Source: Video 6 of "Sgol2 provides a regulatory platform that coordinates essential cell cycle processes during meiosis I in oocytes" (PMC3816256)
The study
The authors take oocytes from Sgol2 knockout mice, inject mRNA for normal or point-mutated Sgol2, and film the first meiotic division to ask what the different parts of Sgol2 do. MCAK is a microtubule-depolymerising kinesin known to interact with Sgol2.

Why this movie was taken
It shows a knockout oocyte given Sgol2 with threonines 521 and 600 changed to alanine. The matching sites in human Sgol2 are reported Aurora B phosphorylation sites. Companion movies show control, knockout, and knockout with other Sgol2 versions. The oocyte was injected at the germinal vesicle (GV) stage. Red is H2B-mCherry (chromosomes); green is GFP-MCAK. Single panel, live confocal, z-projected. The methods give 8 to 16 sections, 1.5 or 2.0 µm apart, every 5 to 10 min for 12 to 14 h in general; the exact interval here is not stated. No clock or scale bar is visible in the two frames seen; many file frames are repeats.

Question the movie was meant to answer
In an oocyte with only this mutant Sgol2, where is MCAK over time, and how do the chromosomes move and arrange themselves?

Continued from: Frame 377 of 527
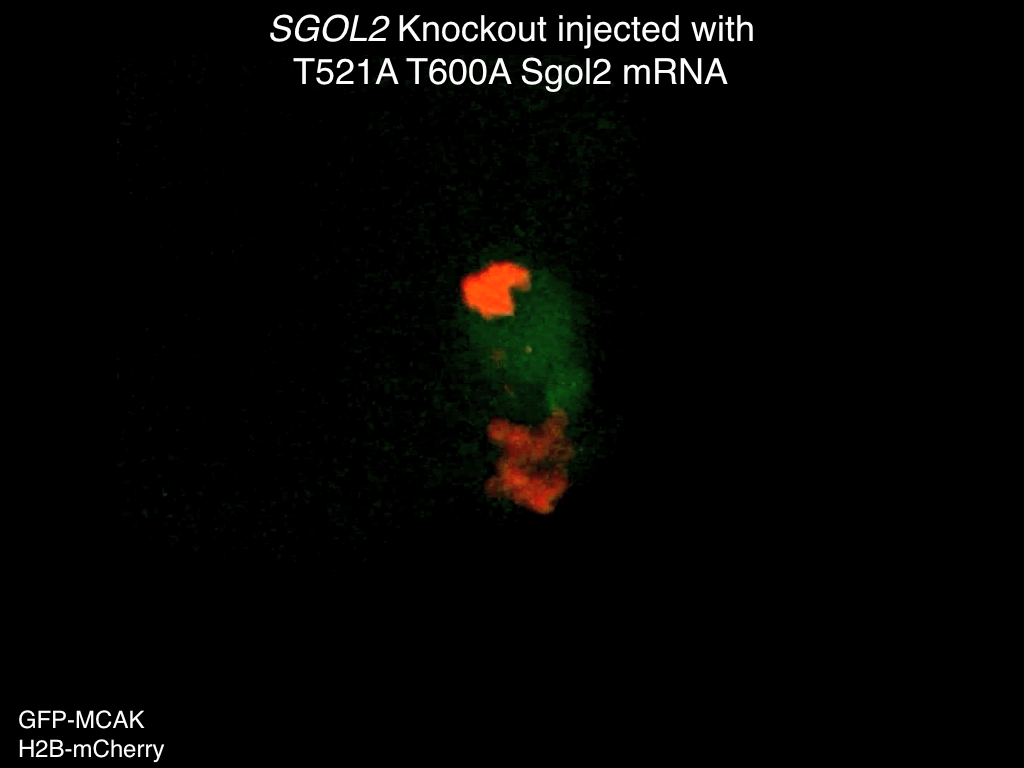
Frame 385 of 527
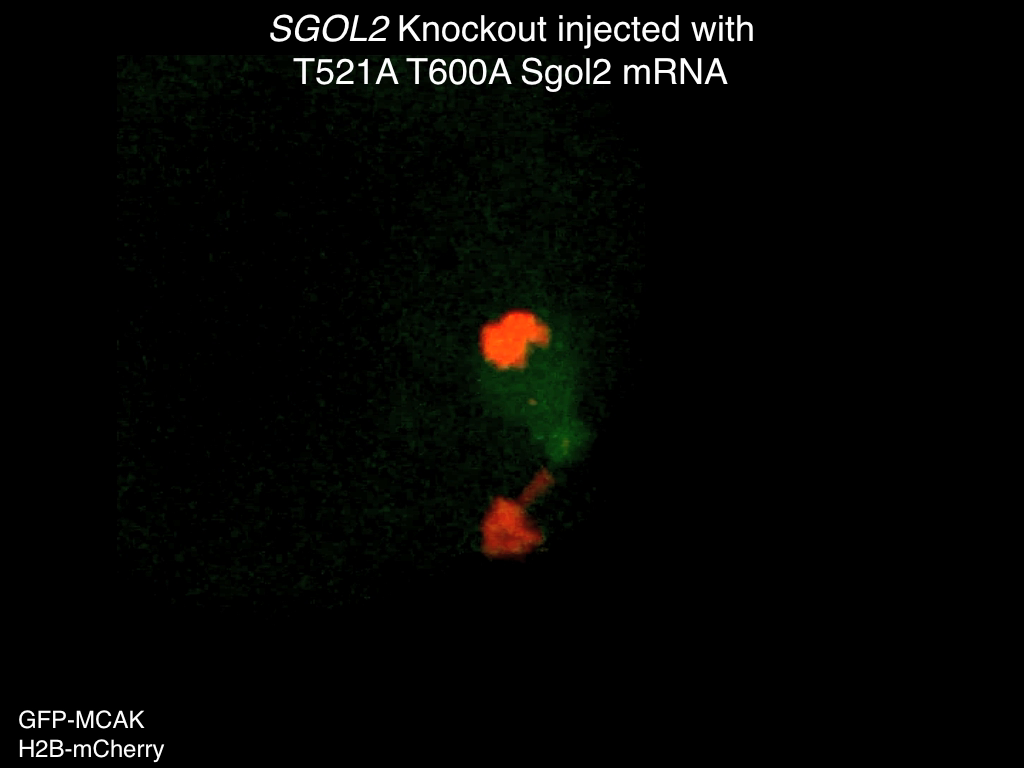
The oocyte is probably in telophase I, with the spindle between the two sets narrowing toward a midbody. The GFP-MCAK haze, an oval before, now tapers from the dense set to a small bright knob near the other set. That fits midzone microtubules being bundled by a cytokinetic furrow, and makes the haze itself less likely to be a polar body. The looser set straddles the outline of the oocyte's cytoplasm while the dense set lies well inside it, so the looser set is probably the one heading for the polar body, though no membrane is labelled.

That set has contracted into a compact block of nearly the dense set's area, so its earlier size partly reflected dispersal rather than extra chromosomes. One straight arm of chromatin still points to the MCAK knob, so my idea that pulling had eased does not hold for this chromosome: it may be tethered, or simply late in clearing the midzone. The sets remain about equally far apart, while the small speck with both H2B and MCAK persists between them and a fainter one lies at the knob. The chromosome sets themselves carry no centromere-like MCAK foci.

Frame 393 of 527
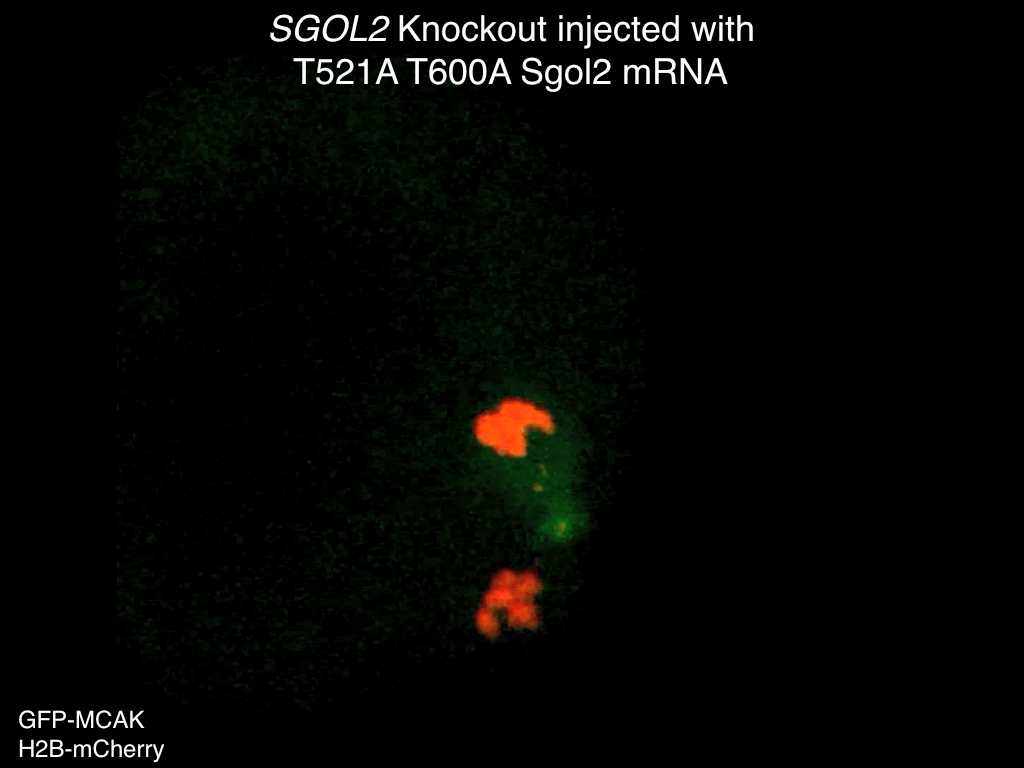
The oocyte is continuing through telophase I, and the last chromosome trailing across the midzone has been cleared into its set. The arm that pointed at the MCAK knob is gone, leaving only a faint H2B-mCherry trace at its old tip, which favours late release over a lasting tether. Its set has changed from a solid block into several rounded lobes, probably chromosomes or groups loosening as spindle pulling fades, whereas the dense set keeps its hooked shape.

GFP-MCAK has become more concentrated in the knob, while the haze between it and the dense set has thinned. This fits midzone microtubules bundling into a midbody, although no furrow is visible. Three small specks now lie in a row between the dense set and the knob, each with both H2B-mCherry and MCAK above the haze; they may be chromatin fragments strung along the last midzone microtubules. The knob keeps its place relative to the dense set, and the sets are no farther apart; the shared displacement of both sets and the oocyte outline is not segregation.

The loosened lobes show no centromere-like MCAK foci.

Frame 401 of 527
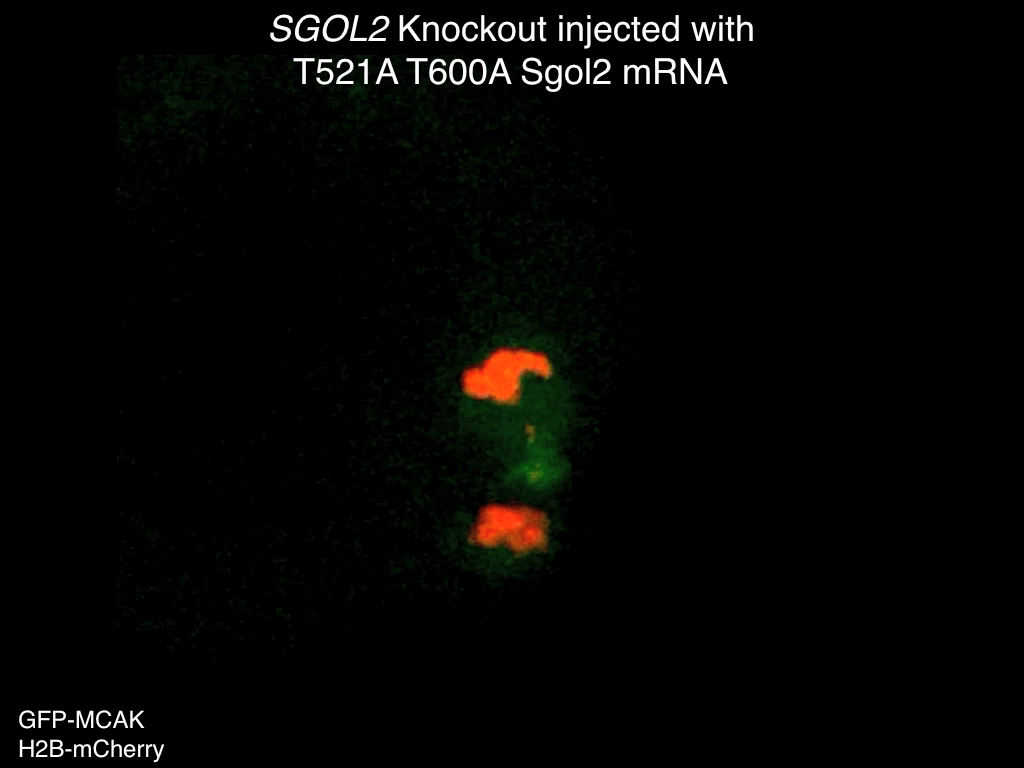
The oocyte remains in telophase I, and its two chromosome sets now look like the two ends of one spindle with the MCAK knob at its midzone. A faint GFP-MCAK haze has appeared around the outer side of the looser set, which earlier had almost none. This may be MCAK on microtubules there or in the cytoplasm of a forming polar body, or a change in depth may have revealed it. The knob has widened into a short band across the axis, and the haze leading to the dense set is broad again, so narrowing toward a midbody is not clearly progressing.

The looser set has regrouped from separate lobes into a compact block, so my suggestion that it was loosening as pulling faded is weakened. It also lies nearer the knob, probably through tilt or relaxation of the spindle. One elongated H2B-mCherry speck persists between the dense set and the knob, perhaps a chromatin fragment left behind. Neither set shows centromere-like MCAK foci.

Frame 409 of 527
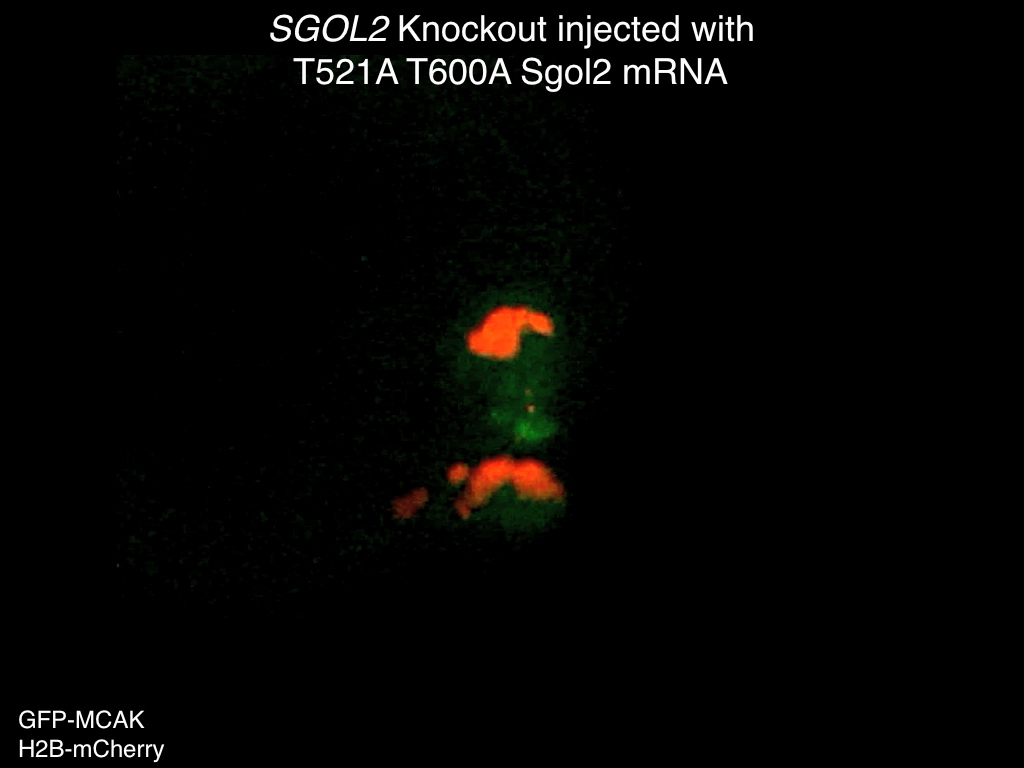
The oocyte remains in telophase I, but the looser chromosome set has spread again, and not all its chromosomes are held together. The block has opened into an arch that cups a GFP-MCAK haze on its outer side, with one small rounded piece beside it and a fainter, elongated one well off the division axis. The arch fits chromosomes ranged around a spindle pole, or spreading as microtubules reorganise. The outlying pieces may have drifted out as the set loosened, or be chromosomes previously outside the imaged depth, perhaps including the laggard lost earlier. Their small size doesn't show whether sisters separated. My retreat from the loosening idea at frame 401 was probably premature.

The dense set stays compact and hooked, and the sets are no farther apart. MCAK still marks the midzone, with two tiny H2B-mCherry specks nearby, so cytokinesis isn't visibly advancing. Neither the arch nor the isolated pieces carry distinct MCAK foci, though the faint outlier is a weak test.

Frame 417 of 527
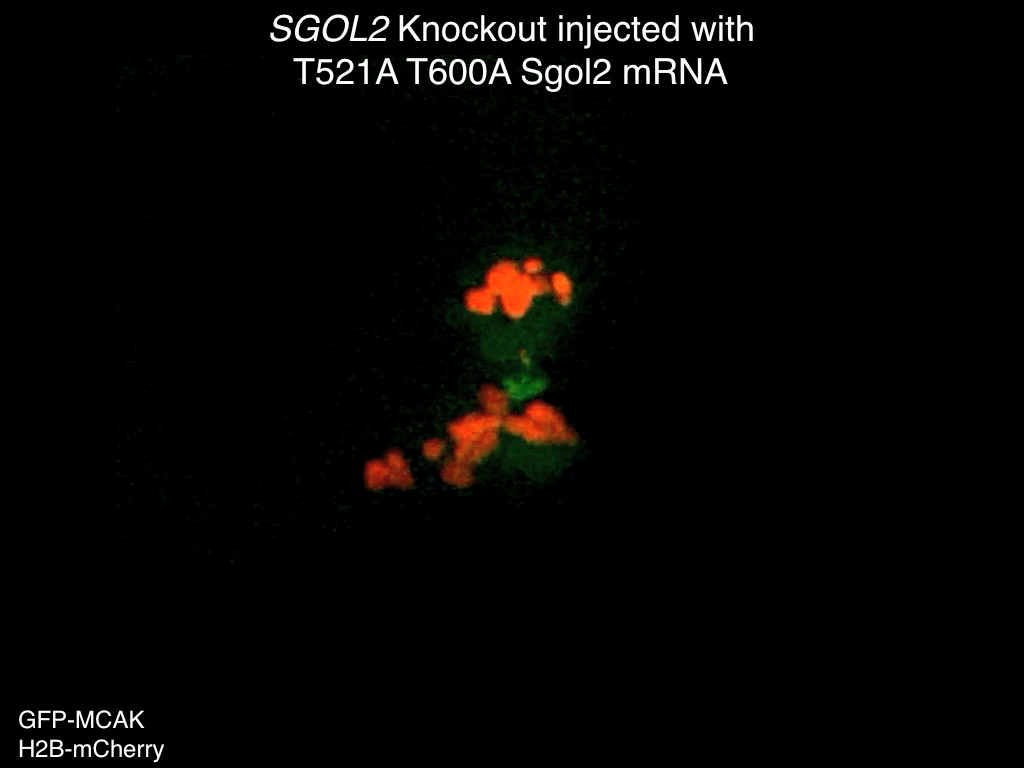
The oocyte is leaving anaphase behind, as both chromosome sets now loosen, including the one that had stayed dense. That set has opened from a smooth hook into rounded lobes with two nearly separate small pieces. Its partner has spread into a chain of lumps. Mouse oocytes normally go from telophase I to meiosis II without rebuilding a nucleus, so this may be chromosomes dispersing as the first spindle is dismantled. Separated sisters would also give small free pieces, but size alone can't show that.

The outlier is brighter and has several lobes, so it is probably more than one chromosome, previously partly outside the imaged depth. Another lump now projects beside the MCAK midzone, either shifted there or revealed by tilt.

GFP-MCAK at the midzone has tightened into one compact band, with the haze beyond it thinned and a faint H2B-mCherry streak alongside. This again favours a forming midbody, though completed cytokinesis can't be judged. Even the newly separated pieces show no distinct MCAK foci.

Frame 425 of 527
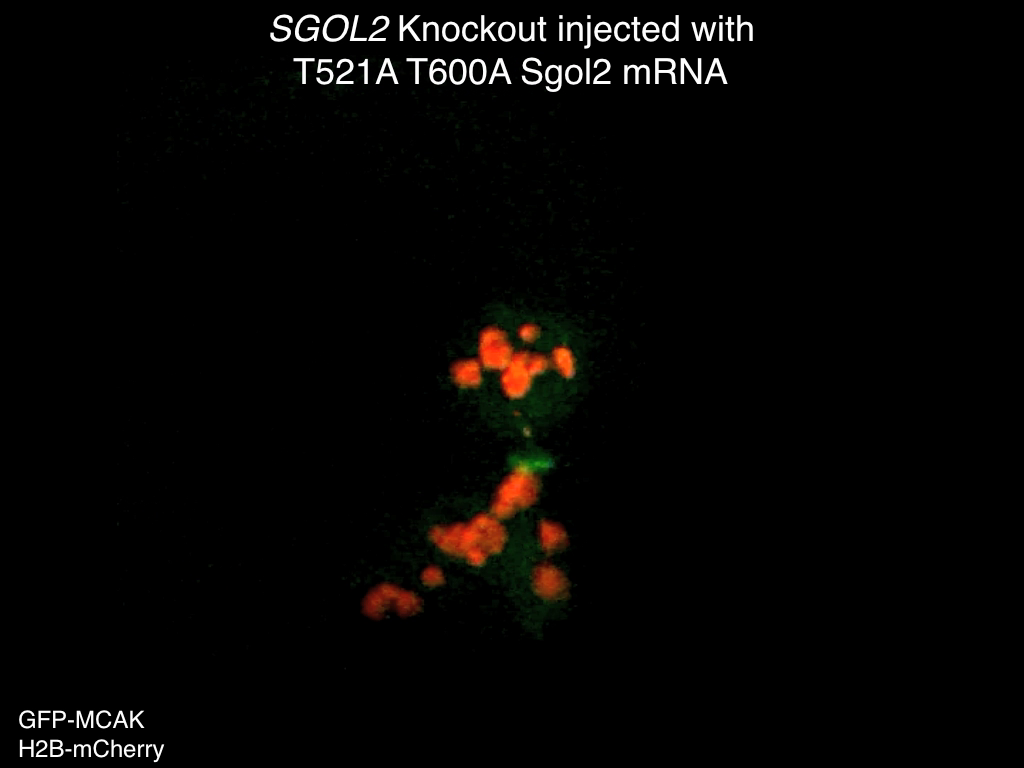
The oocyte is finishing telophase I, with its chromosomes dispersing at both ends while the spindle midzone keeps compacting. The set that stayed dense longest has separated into about half a dozen rounded pieces, and its partner's arm beside the midzone has broken into two isolated lumps. This fits loss of spindle pulling as the first spindle is dismantled, although separated sisters remain possible because lumps cannot be counted as chromosomes.

GFP-MCAK has flattened into a thin bar across the axis, which strengthens the midbody reading; the control and knockout companions form a similar bar. A fainter, rounded MCAK haze encloses the formerly dense set. That alone does not make it the polar body: the rescued companion has the same haze around the chromosomes it keeps, and here it is the partner set that had come to lie at the oocyte outline. The partner therefore remains the likelier polar body set.

An elongated chromosome or group now abuts the bar and could obstruct cytokinesis, while two small H2B-mCherry specks persist on the other side. The one nearer the bar carries a compact MCAK spot nearly three times as bright as its surroundings, so it may be a fragment holding MCAK or part of the midzone. The dispersed pieces still lack distinct centromere foci, which is informative again: the rescued oocyte regains foci about six imaging steps after its sets part, and nine have passed here.

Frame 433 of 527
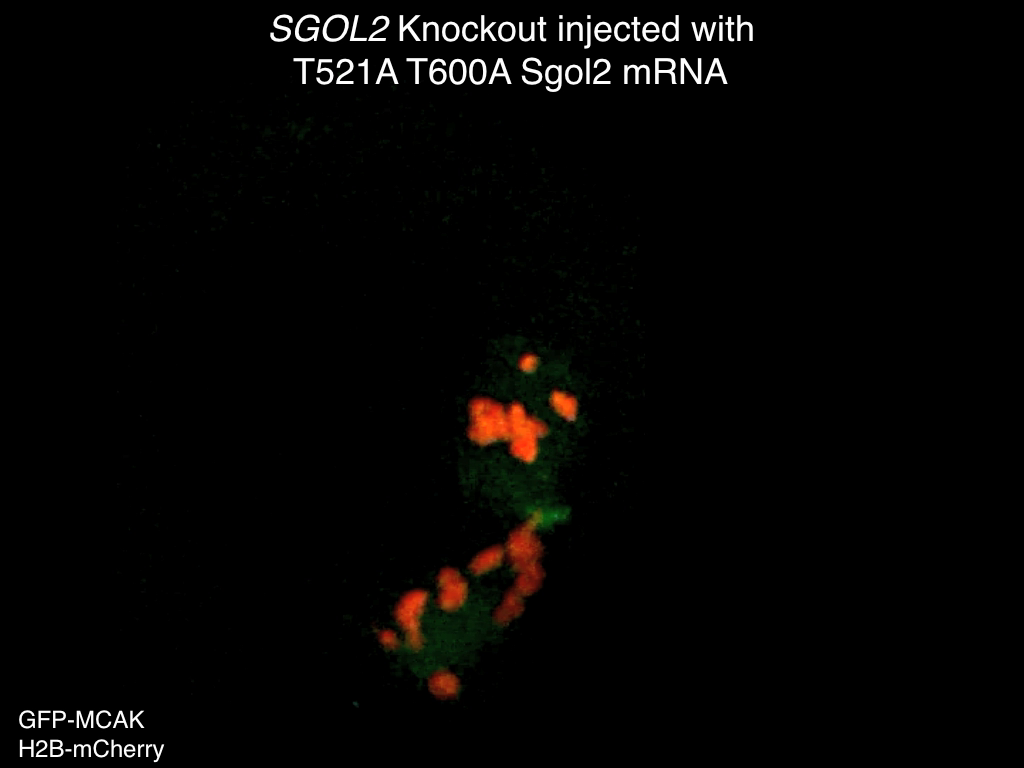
The oocyte is probably between telophase I and meiosis II, with the looser chromosome set now spread inside what is likely the polar body. Its chromosomes, a loose scatter with a separate outlier at the last note, line two sides of an oval GFP-MCAK haze, with one lump beyond its far end. The companion oocyte given normal Sgol2 looks much the same at this stage: its polar body is filled with MCAK haze and its chromosomes lie scattered along the edges. New microtubules arranging the set as in early prometaphase could also produce this, but need not be invoked.

The other set has partly regrouped into a clump with two free pieces. A faint MCAK haze around it reaches back to the midzone, which fits the remains of the half-spindle on the oocyte's side.

The MCAK bar persists, and the chromatin abutting it now narrows to a tip that overlaps it. This chromosome is probably caught in the midbody, which could hinder abscission. The small H2B-mCherry specks are no longer distinct. MCAK at this tip is best explained by the midzone; the separate chromosomes still lack centromere-like foci.

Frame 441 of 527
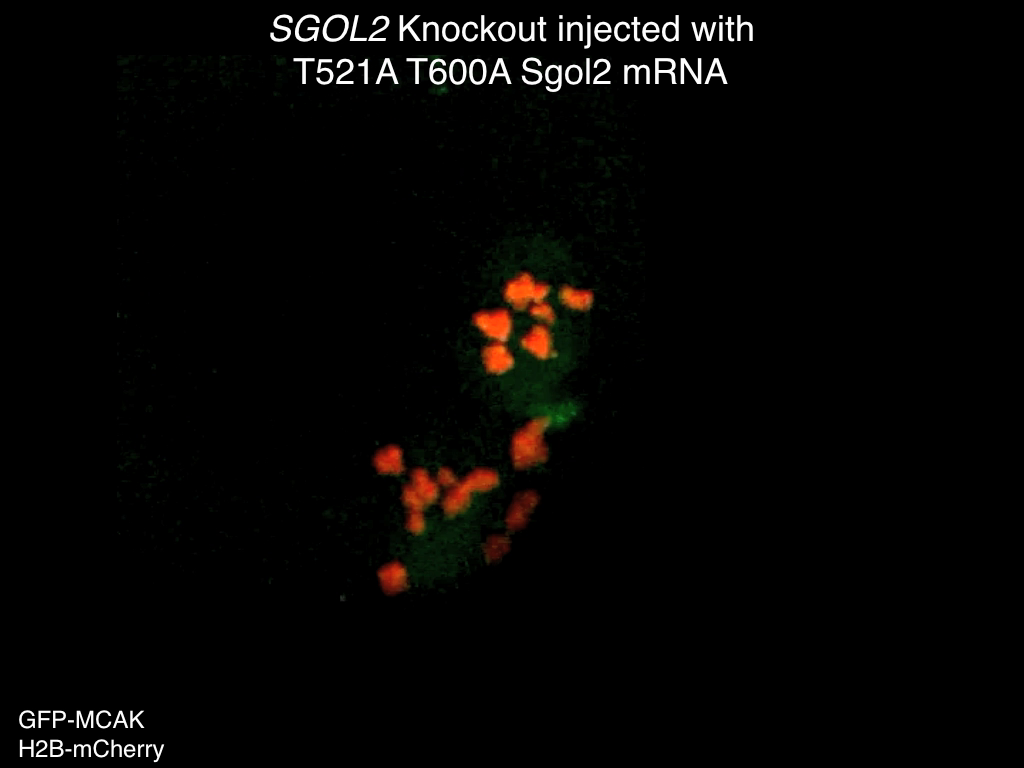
The oocyte is still between telophase I and meiosis II, and neither chromosome set has gathered into a plate. The set farther from the visible oocyte margin has opened again from a clump into about half a dozen pieces, with GFP-MCAK haze around and beyond them, so its regrouping at frame 433 was temporary. Its partner still flanks the other haze, but less regularly: several lumps have bunched on one side, two dimmer ones lie along the oocyte margin, and single pieces sit farther out. Ongoing microtubule rearrangement could move chromosomes this way, although tilt may contribute, and an organised meiosis II spindle is not yet evident.

The chromosome or group abutting the MCAK bar has separated from its neighbours, yet its tip still meets the bar. That strengthens the case for trapping at the midbody, although no completed cytokinesis is visible.

One tiny MCAK-positive speck touches a separated chromosome, but a lone speck could be noise or debris. The other pieces lack distinct centromere foci.

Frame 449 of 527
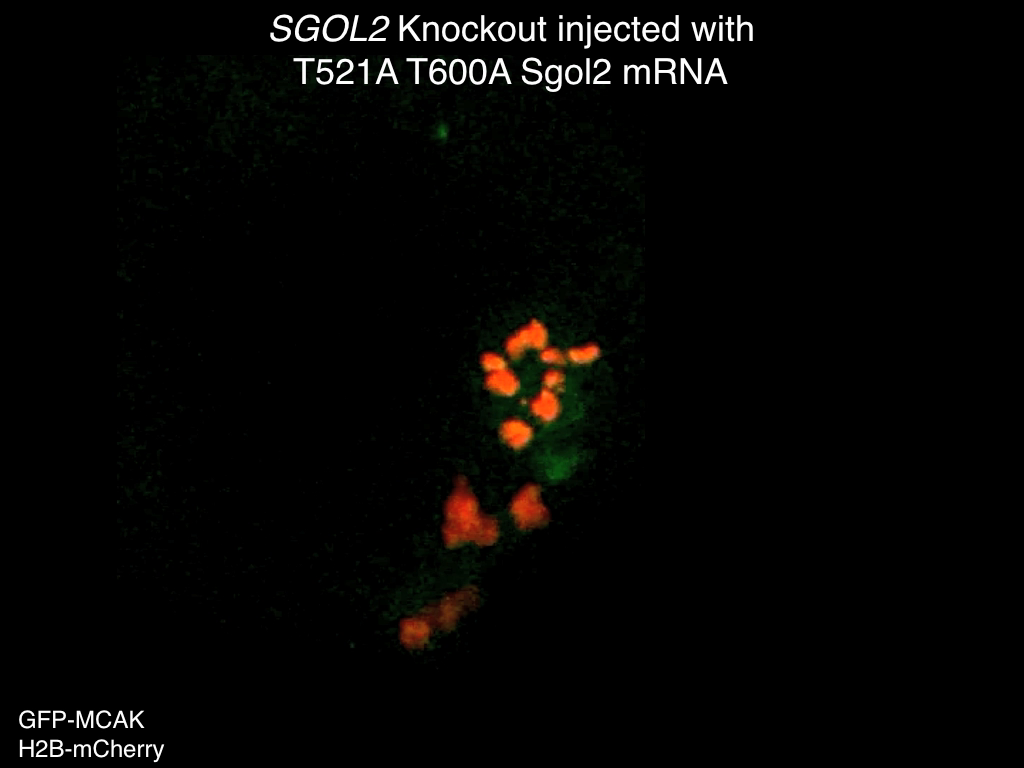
The oocyte is still between telophase I and meiosis II, and the set farther from the oocyte margin now looks more like an early prometaphase arrangement. Its chromosomes have separated into about eight or nine pieces of unequal size, ringed around a hollow containing faint GFP-MCAK, as if new microtubules were pushing them outward. The smallest pieces could be single chromatids, released if centromeric cohesion was lost, but overlapping or tilted chromosomes could look the same.

Its partner has instead bunched: most lumps have merged into one clump nearer the midzone, leaving a dimmer, elongated group by the margin with weak MCAK haze between them. Tilt or depth may contribute to this split.

The chromosome that touched the MCAK bar is now blunt and clear of it, so my trapping idea looks wrong; it was probably only lingering there. The bar has softened into a rounder patch, suggesting midzone microtubules are loosening or seen at another angle. The isolated chromosomes still lack distinct MCAK foci.

